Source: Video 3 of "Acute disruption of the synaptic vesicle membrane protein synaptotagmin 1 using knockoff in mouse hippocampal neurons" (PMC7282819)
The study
The authors build a drug-controlled method, knockoff, in which a viral protease (HCV NS3/4A) fused to a membrane protein cuts it once an inhibitor (paritaprevir) is washed out. They apply it to synaptotagmin 1 (SYT1), a calcium sensor on synaptic vesicles, and study transmitter release in cultured neurons.

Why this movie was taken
It is part of the optical recordings of release without stimulation. Cultured mouse hippocampal neurons lacking their own Syt1 (Cre-treated floxed line) carry the self-cleaving SYT1 and are filmed 6 h after inhibitor washout. Tetrodotoxin (1 µM) blocks action potentials; calcium is 2 mM. The neurons express iGluSnFR, a cell-surface sensor that brightens when it binds glutamate. Single panel, one focal plane, greyscale, background-subtracted using a walking average, so grey means little change and brighter means a rise in signal. Frames were taken every 200 ms for about 60 s; a clock in seconds is printed top left. Scale bar 5 µm. A smaller area of this recording is Video 2.

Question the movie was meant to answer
Does the glutamate signal change over one minute without stimulation, and if so where, when and how often?

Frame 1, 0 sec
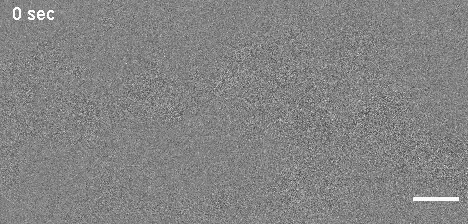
These hippocampal neurons meet at synapses, where the presynaptic bouton holds vesicles filled with glutamate. Normally an action potential opens calcium channels, calcium binds SYT1 on the vesicle, and SYT1 works with the SNARE proteins to drive fusion within about a millisecond. Work in other preparations shows that SYT1 also restrains fusion at rest, so its loss often raises the rate of spontaneous release. Here the only SYT1 is the self-cleaving version, and six hours after inhibitor washout much of it has probably been cut, although this movie does not measure that. With tetrodotoxin silencing action potentials, any release should be spontaneous, mostly single vesicles fusing. Each fusion should appear as a brief brightening of iGluSnFR a micrometre or so across, fading as glutamate diffuses away and is taken up by transporters.

At the first time point the neurons show no clear release: no compact bright spot rises above the grain, either across the field or in the close-up. The coarser-grained bands probably mark sensor-bearing neurites, because brighter resting fluorescence leaves more photon noise after subtraction, so they do not indicate glutamate. One 200 ms sample without an event is compatible with sparse, random fusion and says nothing yet about its rate.

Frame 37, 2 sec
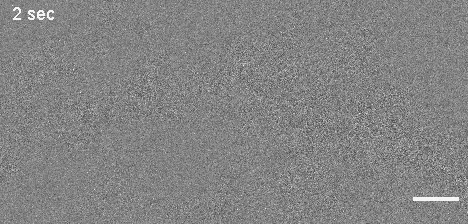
The neurons may show a first release at about 0.8 s, when iGluSnFR brightens for a single 200 ms sample over about 1 µm on the left neurites. It stands only modestly above the grain, so I call it probable. With action potentials blocked, each bouton depends on rare, random fusion of single vesicles, so mostly quiet membrane is expected even if losing SYT1 has loosened the restraint on resting fusion.

Two weaker brightenings near the lower edge, at about 1.4 s and, some 2-3 µm away, at 2 s, have about the right size for glutamate from one vesicle. Each barely exceeds the grain and is gone by the next frame, so I treat them as candidates and do not count them.

The sensor-bearing bands stay where they were and do not brighten together, which argues against a synchronous, network-wide glutamate rise and fits the tetrodotoxin block. Two seconds are too short to estimate a rate.

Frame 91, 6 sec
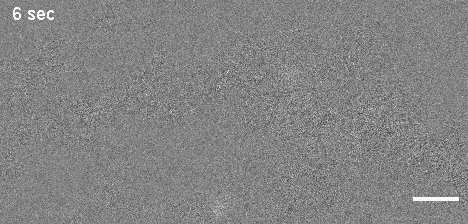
Single boutons now release glutamate one at a time. The strongest pulse comes from a bouton at the lower edge at 3 s, where iGluSnFR brightens over about 1.5-2 µm. The same spot, to within about 0.3 µm, brightens again at 6 s, so one bouton has probably released twice. It lies where the candidate stood at 1.4 s, which makes that earlier rise more credible. A weaker pulse appears on the upper central neurites late in the 3 s period. At 4 s two patches of about 1 µm rise in the same frame, one left of centre and one just below the central neurites, about 8 µm apart, with no rise between them.

The pulses at 3 and 4 s fill one or two 200 ms frames, and each site then looks slightly dark for about 0.6 s. That is expected if each frame is compared with the three before it, and the depth of the dip means the glutamate signal itself had ended, through diffusion and uptake, and was not merely subtracted away.

The sites light up without a field-wide rise, so fusion is probably spontaneous and independent at each synapse. Without a control with intact SYT1, this cannot show that cleavage raised the rate.

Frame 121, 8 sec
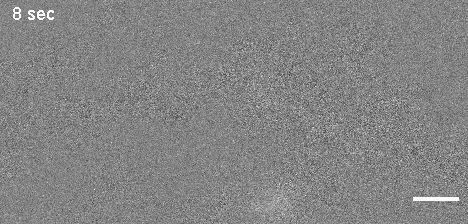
A second release site near the lower edge now discharges glutamate. At 8 s iGluSnFR brightens about 6 µm from the spot that flashed at 6 s, too far to be the same bouton firing again. Nothing was visible there 200 ms earlier, so fusion was abrupt. The patch spans roughly 3-4 µm, wider than earlier ones. More than one vesicle may have fused, or glutamate may have spread over more sensor-bearing membrane, but a site slightly out of focus would also look broad.

Just before it, the left-of-centre bouton that released at 4 s releases twice more, at 7.6 and 8.0 s, from the same spot to within about 0.2 µm. Each pulse is about 1 µm across and the first has ended before the second begins, which fits two separate vesicle fusions at one bouton. Weaker, probable pulses appear near the lower edge and on the left neurites at about 7 s.

The 6 s lower-edge pulse lasted about two frames and then ended, leaving a brief dip. The neurites show no shared rise, which again fits independent, spontaneous fusion.

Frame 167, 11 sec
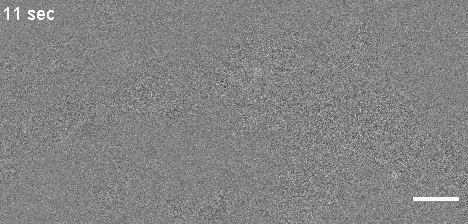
A bouton just below the central neurites now makes a very sharp release. One frame after the broad lower-edge flash, while the clock still reads 8 s, iGluSnFR brightens there over only about 1 µm, more intensely than in any earlier compact event. It is the spot that rose weakly at 4 s, so the same bouton has probably released twice, and its signal is largely gone 200 ms later. A fainter rise left of centre accompanies it. The site of the broad release is already slightly dark, so even that large glutamate pulse was cleared within a frame or two. The two flashes lie about 9 µm apart, so their close timing is probably chance.

The neurites then stay quiet until 10 s, when one weak pulse on the right-of-centre neurites and a probable repeat left of centre appear. Around 11 s three compact patches of about 1 µm follow within two frames: on the left neurites first, then on the upper central and lower right neurites. They are far apart with no rise between them, and each is consistent with a single vesicle.

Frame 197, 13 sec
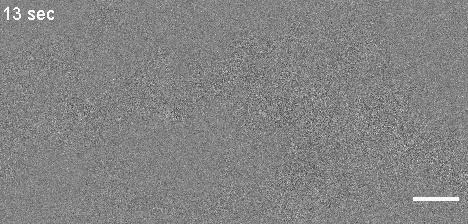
Release moves to other synapses. The patches seen at 11 s are gone within a frame, as expected for single-vesicle glutamate pulses that are quickly cleared. Late in the 11 s period a bouton on the upper right neurites brightens iGluSnFR over about 2 µm and fades by the next frame. A spot about 1 µm across then rises on the right neurites in the 12 s period.

The clearest event comes one frame later, late in the 12 s period, on the neurites below and right of centre. The patch is about 2 µm across and brightest there, but in the same frame a fainter rise stretches roughly 10-15 µm along the central neurites. At 13 s a weaker diffuse rise remains on the central neurites. This is the first signal that is not confined to one spot. It could be several nearby boutons releasing together, one release spreading over densely sensor-bearing membrane, or out-of-focus neurites. The movie cannot separate these. The left neurites do not join in, so it is still not a network-wide discharge.

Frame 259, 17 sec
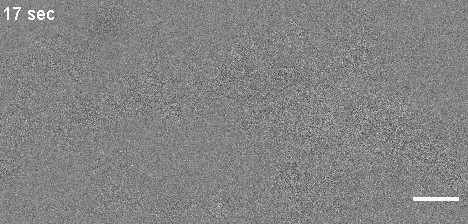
A site near the upper left makes the largest glutamate release so far. Late in the 16 s period iGluSnFR brightens there over about 3 µm, rising from nothing within one 200 ms frame and far above the grain. By the next frame the signal is almost gone, and the place stays darker than its surroundings while the clock reads 17 s, because each frame is compared with the few before it. So much glutamate cleared so fast fits a brief discharge, perhaps of several vesicles, although spread over nearby membrane or slight defocus could also broaden it. No release had been seen at this place before.

Otherwise the boutons release sparsely. A diffuse rise crosses the upper central neurites early in the 13 s period, a compact patch appears on the left neurites at 14 s, and weak pulses follow on the upper central and left-of-centre neurites at 15 s. Small rises just below the central neurites at 16 s and near the lower edge at 17 s remain candidates. The large release did not recruit the neighbouring neurites, so it stayed local.

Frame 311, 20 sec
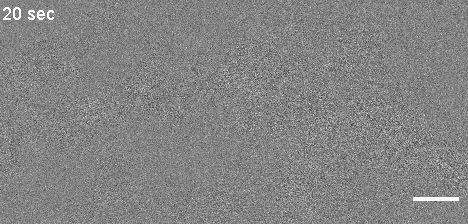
Boutons go on releasing glutamate sparsely, and the clearest pulse comes from the left neurites. At 19 s iGluSnFR brightens there over about 1.5 µm for one frame and the site then dips, as expected for a brief, cleared pulse. It is the spot that released at 11 s, so the same bouton has probably released twice, about 8 s apart. A rise at the far left edge appears in the same frame, about 12 µm away with no signal between, so chance coincidence is more likely than spread.

Late in the 19 s period the left-of-centre neurites brighten over about 2-3 µm, probably another release, lost by the next frame. Weak rises on the right-of-centre neurites around 18 s, and on the left and upper central neurites late in the 20 s period, barely exceed the grain and remain candidates. The densely sensor-bearing right neurites show no distinct event, so the activity stays local and unsynchronised.

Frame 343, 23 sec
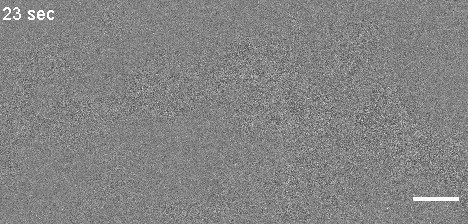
The boutons release only weakly in this stretch, but they are not silent. At 21 s iGluSnFR brightens over about 1 µm on the left neurites, where the first probable release stood at 0.8 s, and at 22 s on the lower right neurites, at the spot that released at 11 s. Late in the 22 s period the lower-edge bouton that released at 3 and 6 s brightens again. Each rise lasts about one frame and is followed by a slight dip, which fits small, brief glutamate pulses. They are modest, so I call them probable, but their return to spots used before makes real release more likely than noise.

The same boutons therefore seem to release repeatedly, at long and irregular intervals, as expected when vesicles fuse at random from a pool that is not used up by a single event. A very faint rise on the central neurites in the 21 s period remains a candidate. The sensor-bearing neurites show no shared rise.

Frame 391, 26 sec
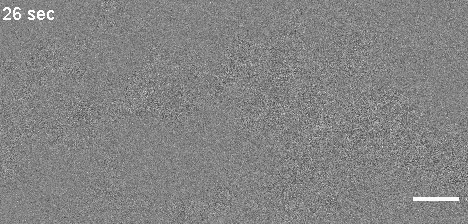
The lower-edge bouton makes a clear release. iGluSnFR there brightens over about 1.5 µm at 24.6 s, having shown no rise 200 ms before, and the patch is almost gone one frame later. That is the pulse expected when one or a few vesicles fuse abruptly and their glutamate is quickly cleared. Its position matches the releases at 3, 6 and 22 s to within about half a micrometre, so one bouton, or a tight cluster of them, keeps releasing here.

A patch left of centre follows in the next frame, about 14 µm away, with no rise between them. At 25.6 s a weaker pulse lies near the left-of-centre bouton that released at 4 and 8 s. At 26 s a very compact, bright patch, less than 1 µm across, appears between the left and left-of-centre neurites, where no release had been seen, and is gone in the next frame. Such a small spot fits fusion of a single vesicle in good focus. The densely sensor-bearing right neurites show no distinct release, so the other synapses were not recruited.

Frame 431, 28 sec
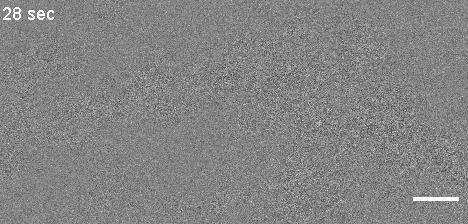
A site on the lower neurites, right of centre, makes the largest release of this stretch. Late in the 26 s period iGluSnFR brightens over about 3 µm, where no rise had been visible 200 ms earlier, and one frame later the signal has nearly gone. The patch is broad and its centre lies only about 1.3 µm from the broad release at 8 s, so the two overlap and the same site may have fired both times. Several vesicles may have fused, though spread over sensor-rich membrane or slight defocus could also explain the width.

At 27 s a bouton on the right neurites makes a compact release about 1 µm across, which also fades within a frame. Weaker, probable pulses follow on the left neurites, near the spot active at 21 s, and at the upper right early in the 28 s period. A faint spot on the central-right neurites late in the 28 s period is only a candidate. None of these is joined by its neighbours, so even a large glutamate pulse stayed local.

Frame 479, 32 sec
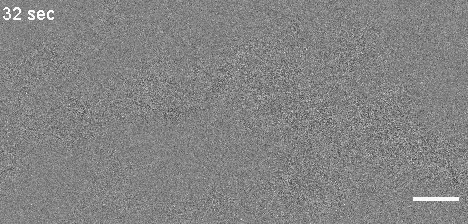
The boutons keep releasing glutamate, and the widest signal so far appears at 31 s. On the central-right neurites iGluSnFR brightens over about 4-5 µm and, unlike most events, is still partly raised in the next 200 ms frame before it dips. Several vesicles or neighbouring boutons may have released together, or glutamate may have lingered on dense sensor-bearing membrane; defocus could add to the width. One frame after its onset a patch 2.5-3.5 µm across rises on the lower neurites right of centre, about 8 µm away and some 2 µm from the 26 s release. A shared site there is possible but not secure.

Earlier, a compact release of about 1 µm on the left neurites at 30 s is clear, at the spot active at 0.8 and 21 s. Weaker pulses appear at 29 s left of centre and at the far left, and at 31 s on the upper right neurites and, in a patch of about 1 µm, left of centre. All end within about half a second, so glutamate does not accumulate despite the repeated release.

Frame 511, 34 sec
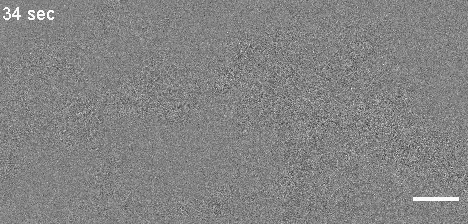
Boutons go on releasing glutamate in small, separate pulses. Late in the 32 s period iGluSnFR brightens over about 2 µm on the neurites left of centre, the clearest event of this stretch, and the patch is gone one frame later. At 33 s a compact patch appears on the right neurites, and 200 ms later the lower-edge bouton brightens again, some 19 µm away, with a weaker rise on the lower neurites right of centre. Nothing brightens between these places.

Each site then dips for about half a second, which fits brief, cleared pulses. The lower-edge patch again coincides with the spot that released at 3, 6 and 24 s, and a weak rise at 32 s lies there too, so this bouton is now among the most active. A faint rise on the upper central neurites late in the 33 s period is the least certain. The near-coincidence at 33 s probably reflects chance among many independently releasing synapses, not spread.

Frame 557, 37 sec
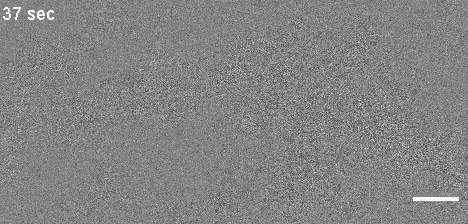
The lower-edge bouton carries most of this quieter stretch. iGluSnFR brightens there weakly in the 35 s period and then more clearly at 37 s, over about 1-1.5 µm, at the same spot that released at 33 s. The 37 s pulse is gone by the next frame and leaves a slight dip, as expected for brief, cleared glutamate. A bouton that can release again within a second or two still has vesicles ready to fuse.

At 36 s a small rise on the far left neurites is a probable release, and one on the lower neurites right of centre, in the region active at 26 and 31 s, barely exceeds the grain. Other neurites show no distinct event. Such a sparse stretch, without any shared rise, fits random, independent fusion and does not show that vesicles have run low.

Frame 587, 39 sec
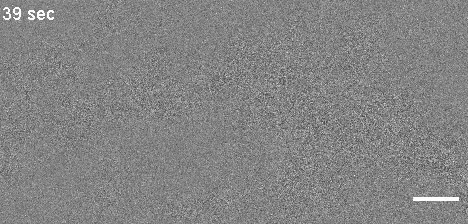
Three separate boutons release glutamate in three successive 200 ms frames, ending the quieter stretch. Late in the 37 s period iGluSnFR brightens first on the upper left neurites, then on the left neurites and, as the clock turns to 38 s, at the lower edge. Each patch is about 1-1.5 µm across and had shown no rise in the frame before. The left site is the spot that released at 11 and 19 s, and the lower-edge site released only a second earlier, so both boutons are probably firing again.

The three sites lie about 8-15 µm apart and the membrane between them stays quiet. With many boutons releasing at random, such runs are expected, and nothing here shows that one release triggered the next. The signals fall within a frame, although the left site may rise slightly again 0.4 s later, from a further release or noise. A weaker rise on the central neurites late in the 38 s period is a candidate. The rest of the neurites did not follow.

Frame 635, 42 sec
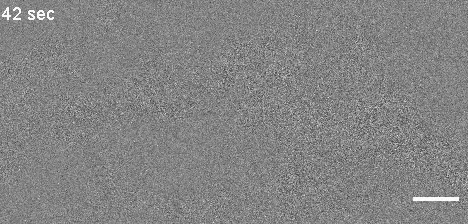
Boutons release only weakly in this stretch. Late in the 39 s period iGluSnFR brightens at the lower-edge bouton and, one frame later, on the right neurites about 15 µm away. Both patches are gone early in the 40 s period. These brief, local pulses fit fusion of one or a few vesicles followed by quick clearance of glutamate. The right neurites are among the richest in sensor, yet the membrane around the patch does not brighten with it, so the glutamate did not visibly recruit neighbouring synapses.

A faint rise on the left neurites early in the 40 s period lies at a spot that released earlier, and a probable pulse follows on the upper left neurites at 41 s. A weak rise left of centre late in the 41 s period is only a candidate. No compact release stands out at 42 s. None of the events here is strong, and activity remains sparse and independent.

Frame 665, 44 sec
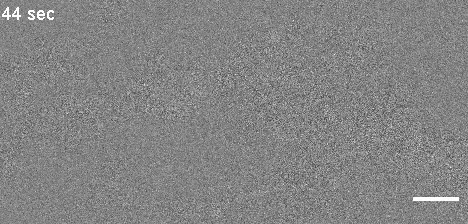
Two boutons make clear glutamate releases in successive 200 ms frames. Late in the 42 s period iGluSnFR brightens sharply left of centre over about 1 µm, where no rise stood out a frame earlier. As the clock turns to 43 s that signal has largely gone and a patch about 1.5 µm across appears at the lower edge, roughly 11 µm away. Both spots have released before, the first at 4 and 8 s and the second many times, so these are probably the same boutons firing again. The membrane between them stays quiet, so the close timing is probably chance.

Both sites later look slightly darker than their surroundings, which fits brief pulses cleared by diffusion and uptake. Late in the 43 s period weaker, probable pulses appear just below the central neurites, at the spot of the sharp 8 s release, and on the upper left neurites, where release occurred at 37 s. At 44 s a diffuse rise left of centre is probable and one on the upper central neurites is a candidate.

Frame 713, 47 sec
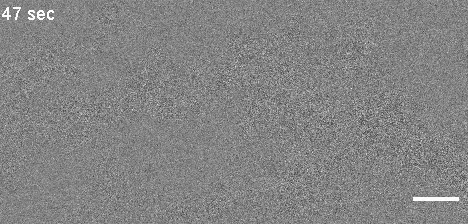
Two boutons release clearly in the 45 s period. At the start of it iGluSnFR brightens over about 1-1.5 µm on the upper left neurites, at the spot that released at 37 and 43 s, so the same bouton is probably firing again. Late in the same period a very compact, bright patch under 1 µm across appears on the lower right-of-centre neurites, where no release had been seen. Its signal falls sharply by the next frame and the site then dips, which fits fusion of perhaps a single vesicle close to the focal plane.

At 46 s a small pulse on the left neurites is a probable further release, and a faint rise left of centre in that period is only a candidate. No release stands out at 47 s. The sensor-bearing neurites show no shared rise, and the pulses stay sparse, local and scattered, as random, independent fusion would produce.

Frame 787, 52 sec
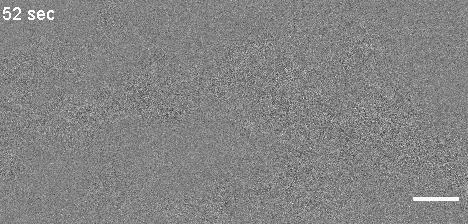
The left-of-centre bouton now releases three times. iGluSnFR brightens there over about 1 µm late in the 48 s period, again at 51.6 s and again at 52.4 s, each time for about one 200 ms frame and at the same spot to within about 0.3 µm. This is where release was seen at 4, 8 and 42 s. Repeated brief pulses from one spot fit a bouton that refills its release sites, or has several vesicles ready, and fuses them at random. Several boutons packed within a micrometre could look the same.

Other boutons contribute as well. The lower right bouton active at 11 and 22 s brightens at 51 s, and probable pulses appear at 48 s on the neurites left of centre and near the lower edge. Between about 49 and 51 s nothing clear occurs. A gap of two to three seconds is among the longest in the recording, so resting fusion continues without a prolonged pause. The neurites show no shared rise, as expected with action potentials blocked.

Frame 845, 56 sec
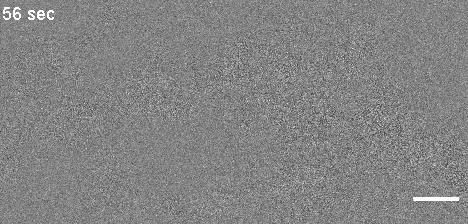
Several boutons release glutamate in quick succession around 55 s. First iGluSnFR brightens over about 2-2.5 µm near the lower edge, some 6 µm from the bouton that has been most active there, so this is another site. In the next two frames compact patches of about 1 µm rise left of centre and then just below the central neurites, the last at the spot of the sharp 8 s release. A weaker pulse on the upper right neurites comes just before. Each signal falls within a frame and leaves a slight dip, as expected for brief, cleared glutamate.

The sites are separated by quiet membrane, so the cluster in time is probably chance and not spread from one synapse to another. From 53 to 54 s only a faint rise left of centre appears, and at 56 s no release stands out. Release near the end of the minute still comes from several places, so vesicles remain available at these synapses.

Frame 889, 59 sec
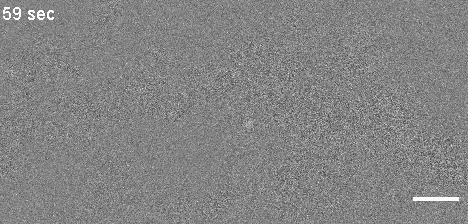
The lower-edge bouton releases again late in the 56 s period, and a bouton just below the central neurites releases at 59 s. At the lower edge iGluSnFR rises over two 200 ms frames to a patch about 1.5 µm across, at the spot used since 3 s. The site is then distinctly darker than its surroundings as the clock turns to 57 s, before fading toward background, which marks the end of the pulse. A weaker patch appears on the right neurites in the same frame, too far away to be spread.

At 59 s the patch below the central neurites is about 1 µm across and was absent a frame earlier, as expected when probably a single vesicle fuses abruptly. Its spot matches releases at 4, 8, 43 and 55 s to within about 0.3 µm, so one bouton has probably released repeatedly. Its clearance has not been seen.

No clear release appears at 57 s. Nearly a minute in, release remains local and scattered in time, with no shared rise. The movie alone cannot say how much of this reflects SYT1 loss.

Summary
Synaptic boutons store glutamate in vesicles. SYT1 normally couples calcium entry to rapid fusion and, in other preparations, restrains fusion at rest; in cultured hippocampal neurons its loss raised the spontaneous rate two- to threefold in older cultures [PMC8985867]. Here tetrodotoxin blocks action potentials and much of the SYT1 has probably been cut, so the remaining release should be spontaneous. iGluSnFR reports it as brief, local brightening on the neurites.

From about 3 s to the end, boutons released glutamate at scattered sites. The largest events were broad ones at 8 s near the lower edge and 16 s at the upper left, and a sharp one at 8 s just below the central neurites. Other clear ones came at 3, 24 and 56 s at the lower edge, 12, 26 and 31 s right of centre, 30 and 37 s on the left, 42 and 52 s left of centre, and 45 s lower right of centre. On average only about a tenth of the signal was left 200 ms later, so glutamate was cleared within a frame or two. Release continued throughout, with no pause longer than about 2.6 s after the first seconds. The neurites never all brightened together, although a faint rise ran along the central neurites at 12 s.

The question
Yes. The glutamate signal changes repeatedly without stimulation, mostly as compact patches about 1-3 µm across on sensor-bearing neurites. Taking every 200 ms frame, about 80 brightenings stand above the noise, some 50 of them strongly. That is roughly 1.3 per second over the whole field of about 50 by 24 µm, and a lower bound because dim events are hidden by noise. The 59 s frame shows one plainly, and the 0 and 42 s frames show quiet moments. Counts per ten seconds were 13, 17, 14, 14, 13 and 10, compatible with a steady rate. More than half of the brightenings occurred within about 0.6 µm of another, so release recurs at preferred spots. Without an intact-SYT1 control, the movie cannot show that cleavage raised the rate.

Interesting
1. A few spots released again and again: one at the lower edge at least nine times, one left of centre about eight times, and one just below the central neurites five times. Nine in a minute is about 0.15 per second, against a mean near 0.02 per second per bouton, with wide variation, in other hippocampal cultures [PMC11063817]. Lost SYT1 clamping, a large ready pool at these boutons, or several boutons within a micrometre could explain it. Confidence is high that spots recur and low about the cause. The same measurement before washout, with a presynaptic marker, would test this.

2. Patches ranged from under 1 µm (26 and 45 s) to 3-5 µm (8, 16 and 31 s). The broad ones could reflect multivesicular release, but defocus or wider spread over sensor-bearing membrane could also explain them. Confidence is low. Amplitude distributions, focal series and reduced vesicle filling could separate these.

3. At 12 s a release right of centre came with a faint rise along 10-15 µm of neurites, the one signal that was not confined to a spot. Near-simultaneous release from several boutons, spread of glutamate, or out-of-focus membrane are alternatives. Confidence is low. Faster imaging at several depths, with transporters partly blocked, would help.

